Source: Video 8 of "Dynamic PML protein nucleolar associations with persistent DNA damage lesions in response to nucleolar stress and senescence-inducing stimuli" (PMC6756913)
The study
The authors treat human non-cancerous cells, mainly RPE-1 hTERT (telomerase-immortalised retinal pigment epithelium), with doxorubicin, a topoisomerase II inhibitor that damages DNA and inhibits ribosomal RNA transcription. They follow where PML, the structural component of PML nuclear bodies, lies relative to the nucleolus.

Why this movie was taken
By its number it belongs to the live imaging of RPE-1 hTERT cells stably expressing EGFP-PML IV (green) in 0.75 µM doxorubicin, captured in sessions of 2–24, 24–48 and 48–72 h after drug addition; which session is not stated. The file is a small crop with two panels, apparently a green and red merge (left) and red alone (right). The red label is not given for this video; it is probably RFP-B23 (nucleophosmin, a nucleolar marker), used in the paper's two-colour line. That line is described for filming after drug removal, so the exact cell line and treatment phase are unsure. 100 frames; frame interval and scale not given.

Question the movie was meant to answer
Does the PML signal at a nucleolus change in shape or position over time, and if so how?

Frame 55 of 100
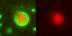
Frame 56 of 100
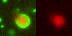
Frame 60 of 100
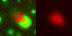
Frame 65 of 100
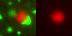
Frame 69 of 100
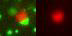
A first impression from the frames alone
Core rounds up while PML stays angular: two materials with different mechanics. Seen: the core label stretches through the gap at frames 57-60, then is compact and rounded by about 63-66. PML over the same period becomes a crescent, then a wedge with arms, and keeps a straight-sided, triangular outline in many frames to the end. Established: nucleophosmin-rich nucleolar phases can behave as viscous liquids. Inference: the core relaxes by surface tension, whereas the PML coat behaves like a cohesive gel or elastic film, or is pinned at several points. The change from complete shell to partial cap also resembles dewetting, but a simple liquid cap should have a smooth curved outline.

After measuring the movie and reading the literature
Nucleolar core slips out of its PML shell
In one filmed event, a ball of nucleolar protein squeezes out of its PML coat and is compact again within about 20 minutes, while the coat shrinks to a cap that is too small and too compressed in this file to tell whether its corners are real.

What this movie cannot show comes first. A claim of two materials with different mechanics needs photobleaching, 3D super-resolution, a perturbation and repeats; none is available. There is one event, in one of six movies examined.

That event is almost certainly the one printed as Fig 5E, 'Stripping off PML with persistence of B23', filmed after doxorubicin washout. The text calls it Video 15, so the file's number misleads about treatment phase. Frame counts set against printed durations suggest 5 min per frame (inference).

Seen in the core: as the shell opens, the nucleophosmin-rich core stretches for four frames (57-60), with aspect ratio up to 1.60, and is back to 1.11 at frame 61, about 20 min after the stretch began. Its red signal is steady across the event, though it rose by about 30% beforehand. The core is not perfectly round elsewhere: single frames reach 1.26-1.32.

Seen in PML: the shell becomes a crescent and then a cap, losing about three quarters of its signal. The cap later becomes compact, aspect ratio 1.58 to 1.15, which speaks against 'angular to the end', although it is then near the resolution limit.

Undecided: whether the cap is angular. Its outer-edge misfit (0.11-0.14 px) is nearer simulated wedges than smooth caps, and its solidity is below most smooth simulations. But the round intact shell misfits by 0.147 px and a round shell in another movie by 0.180 px, whereas small free bodies misfit by only 0.070 px. Scaled by radius, the late cap is slightly worse than all three. No control matches its size, the colour is stored in 2 x 2 px blocks, and the brightest PML pixels saturate. The published panels show mostly smooth-backed half-moons soon after opening, with some triangular later caps.

Mechanism, all inference: a liquid and an elastic core would both round up after a squeeze. A partly wetting liquid cap also has corners where it meets the core, so corners would not prove a gel. PML is losing mass, so its outline is not relaxation at fixed volume. Published exchange rates cut both ways; a liquid-like granular component is established in frog oocytes.

I favour, at about 60%, a shrinking cup or lens left after the core escapes, with gel-like or pinned PML at about 15% each. The nearest paper is the source, which shows and counts this fate (14% of PML-NDS) without measuring shape relaxation. Supplementary Fig 7 was read only as a caption.

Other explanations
1. PML remnant is a cohesive gel or elastic film on a liquid core (about 15%). For: irregular cap by the measures above; PML IV bodies less dynamic as they grow in PML-knockout cells and nearly immobile in a subset of PML-null mouse cells. Against: cap compacts later; in PML-positive cells PML IV residence time is about 337 s, close to one inferred frame. 
2. PML pinned at several sites such as damaged rDNA or chromatin (about 15%). For: cap stays on one pole; the paper finds most PML-NDS with gammaH2AX. Against: nothing decisive; no DNA or damage label here.
3. Rotation or focus change makes the core look stretched (about 7%). For: one 2D view, positional jump at frames 54-56 (largest frame differences in that stretch). Against: stretch points through the gap and red sum is steady.
4. Pure codec or display artefact, no shape change (under 3%). Against: changes span many pixels and appear in Fig 5E.
Within all of these, liquid relaxation and elastic recoil of the core are not separated; the literature favours a liquid-like granular component (frog oocytes).

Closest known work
Nearest: PMC6756913 (opened; source). Same event, stripping reported and counted; also questions phase separation as sole mechanism for funnels. Left as new: only the measured core deformation and return in 4 frames and the later compacting of the cap, one event, no mechanism.
PMC11466457 (opened, passages): same group, recaps bowls, funnels, balloons and PML-NDS; no shell-opening mechanics in those passages.
PMC12146704 (opened, passages): granular component liquid-like, DFC/FC partly viscoelastic solid; frog oocytes, no PML.
PMC8835755 (opened, passages): PML I-V bodies droplet-like in PML-knockout HeLa, PML IV less dynamic in larger bodies; no nucleolar shell.
PMC2854101 (opened, passages): PML IV residence about 337 s in PML-positive mouse cells, immobile subset in PML-null cells; no shape.
PMC8198325, PMC4786410 (abstract openings only, not opened).

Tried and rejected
Smooth-cap against wedge simulations favoured a wedge, but real round shells gave larger pixel residuals, while small round bodies gave smaller ones; I therefore treat the test as inconclusive rather than as evidence for either shape. A first simulation used too little noise to be a fair control. No size-matched round control was found. A second opening event was sought in five other movies; file numbering does not follow the text and none was found. Folders other6 and other13 were in the sandbox though I had not opened them; they were not used, to keep to the five-movie limit. No calls remained for the re-check, so nothing new was run.

